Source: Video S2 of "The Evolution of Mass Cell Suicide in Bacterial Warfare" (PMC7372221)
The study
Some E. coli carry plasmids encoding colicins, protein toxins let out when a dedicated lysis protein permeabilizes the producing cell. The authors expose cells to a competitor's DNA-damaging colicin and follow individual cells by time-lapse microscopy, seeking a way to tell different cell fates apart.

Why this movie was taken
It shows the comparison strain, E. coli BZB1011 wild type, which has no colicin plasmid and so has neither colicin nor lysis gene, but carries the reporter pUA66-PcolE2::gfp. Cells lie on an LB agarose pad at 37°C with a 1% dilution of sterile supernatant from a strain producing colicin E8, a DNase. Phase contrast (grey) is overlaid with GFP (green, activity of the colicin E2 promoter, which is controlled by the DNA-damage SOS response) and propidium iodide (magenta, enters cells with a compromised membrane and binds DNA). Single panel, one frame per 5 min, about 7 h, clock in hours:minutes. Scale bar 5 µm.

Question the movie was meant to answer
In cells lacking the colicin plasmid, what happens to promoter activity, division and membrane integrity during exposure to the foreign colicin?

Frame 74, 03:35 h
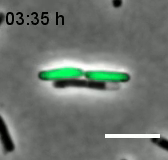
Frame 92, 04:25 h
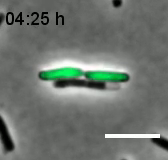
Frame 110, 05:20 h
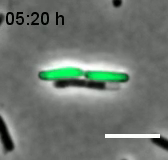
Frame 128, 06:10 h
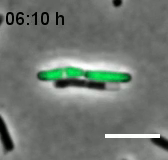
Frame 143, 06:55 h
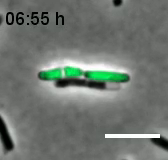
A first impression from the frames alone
A long-arrested, GFP-full cell splits its cytoplasm at midcell without dividing or leaking. Seen: after more than four hours of near-constant shape, a GFP-poor notch appears about 05:35, crosses most of the cell by 05:40-05:45 and is sharp and nearly full-width by 06:40-06:55. Both halves keep GFP, do not move apart, and no dye signal appears. The inner half ends slightly offset from the outer half, as if kinked at the break. Inference: the inner membrane has pulled from the wall at an old or blocked division site (a septal plasmolysis bay), or a septum stalled by SOS was completed late. The timing is unexplained: it comes hours after the growth arrest and the main contraction, so something changed late in a cell that looked inert.

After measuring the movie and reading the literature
Toxin-hit bacteria split their contents without dividing
Hours after a DNA-cutting toxin stops a bacterium growing, its contents can pull apart at the middle inside a shell that does not divide; similar gaps appear in about seven cells of a second movie, and in one of those the middle part emptied while both ends stayed green.

What cannot be tested comes first: there is no membrane label, bleaching, z-stack or toxin-free movie. Retraction, turgor loss and toxin dependence are therefore inferred, and whether the two halves of the main-movie cell are sealed is unknown.

The split itself is real, in one of two arrested, GFP-filled sisters. Nothing interrupts the cytoplasm until 05:30. A notch opens at 05:35 on the side facing the collapsed neighbour; by 06:30 GFP there is about a quarter to a third of its flanks, while the same measure in the right sister stays at 0.85-0.96. The spot turns phase-bright too, so dense material has left it. The halves do not move apart and there is no clear propidium iodide signal, though displayed GFP falls about 15% in each half against 6% in the sister, and magenta creeps up by a few grey levels.

The cell was not inert beforehand. Both sisters shortened in one step at 01:50 and lengthened by 9-12% as the split opened, then fell back. Lengthening is the opposite of what simple shrinkage predicts, and the trigger remains unexplained.

In the wider movie of the same strain and toxin, 7 of roughly 30 cells, by eye, form like gaps. In 2 of 7 the gap closes after 15-20 minutes. That fits membrane pulling off the wall and returning, though it does not rule out a thin septum between two protoplasts. In 2 of 7, filaments shorten or stop growing as gaps open; at least one gap-bearing group keeps its length and another goes on lengthening.

One filament of the 7 shows more. After two gaps appear at 02:55, its middle loses GFP within ten minutes (136 to 23) and later turns faintly dye-positive, while the left end falls only from 79 to 56 and the right end stays green in the images. Those parts no longer shared contents. A pre-existing septum or a pinched membrane would explain it equally well.

The paper prints this very cell, split, in Figure 2B at 360 minutes, but the passages found discuss only absent dye and killing; its supplementary tracks stop near 125 minutes. The nearest work opened, PMC8055701, shows ciprofloxacin-treated E. coli with the same phase-light regions, proved by membrane labels to be plasmolysis. This is therefore a new case, with a DNase colicin, of a known kind. What is left as new is small: closing without a deliberate shock in two cells, and separate fates of parts in one filament.

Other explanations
(1) Retraction on both sides of a stalled or finished septum, i.e. two sealed protoplasts: about 35%, overlapping the best explanation. For: midcell position; one mmc5 filament (1 of 7) whose parts then differ. Against: no constriction seen. Closing gaps do NOT exclude it: two protoplasts could re-swell against a thin septum. (2) Ordinary late division: 10%. For: midcell. Against: no constriction, no separation in 75 min, broad bright space. (3) Pad-wide osmotic or drying change as trigger: 25% as a contributor. For: both sisters change length together at 01:50 and 05:40; several mmc5 gaps appear at frames 35-36. Against: neighbour and edge cells do not follow, but these may be dead; most other mmc5 cells keep their length at 35-36. (4) Focus, fold, display or splice artefact: under 5%. Against: edge gradients steady, change is in phase and GFP, one-sided start, lasts to the end. A z-stack is missing. (5) Slow leak from the split cell: 10%. For: about 15% loss of displayed GFP and small magenta creep. Against: saturation; PI far below that of mmc4 cells.

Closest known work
PMC8055701 (opened at passages; Wong et al. 2021). Same: E. coli under ciprofloxacin, also a DNA breaker, filament and then, tens of minutes to hours in, show phase-light regions between phase-dark ones (about 90% of cells); membrane and periplasm labels prove plasmolysis; a small share re-became turgid for minutes after a hypoosmotic shock. Differs: drug, not a DNase colicin; appears over about 1 min, here the gap deepens for over an hour; condensed ciprofloxacin cells took up SYTOX Blue, here no clear PI. Left as new: the toxin, closing without a deliberate shock (2 cells), and differing fates of parts of one cell (1 filament), neither met in the passages I read. Not opened, from search results only: PMC8418109, PMC3325977 (osmotic shock), PMC8386018 (plasmolysis at cell tips in an envelope mutant), PMC4353708, PMC5292716 (single-cell colicin expression). No colicin paper on retraction was found; the search covers titles and abstracts of open papers only.

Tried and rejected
Focus/drift as cause: edge gradients and sister septum steady. Splicing: frame difference peaks at 116-117 (5.0) but the gap persists. Field-wide event at mmc5 frames 35-36: gaps cluster there, yet other lengths are steady; not fully excluded. Discarded measurements: first mid and right-end boxes for the filament (a neighbouring green cell lay in the box) and the right-tip tracker (stuck on another cell); only the x=930 and y=700 samples of a check are used. GFP concentration in the halves: unusable through saturation. My first version said a finished septum cannot produce a closing gap; withdrawn, as two protoplasts could re-swell against a thin septum.

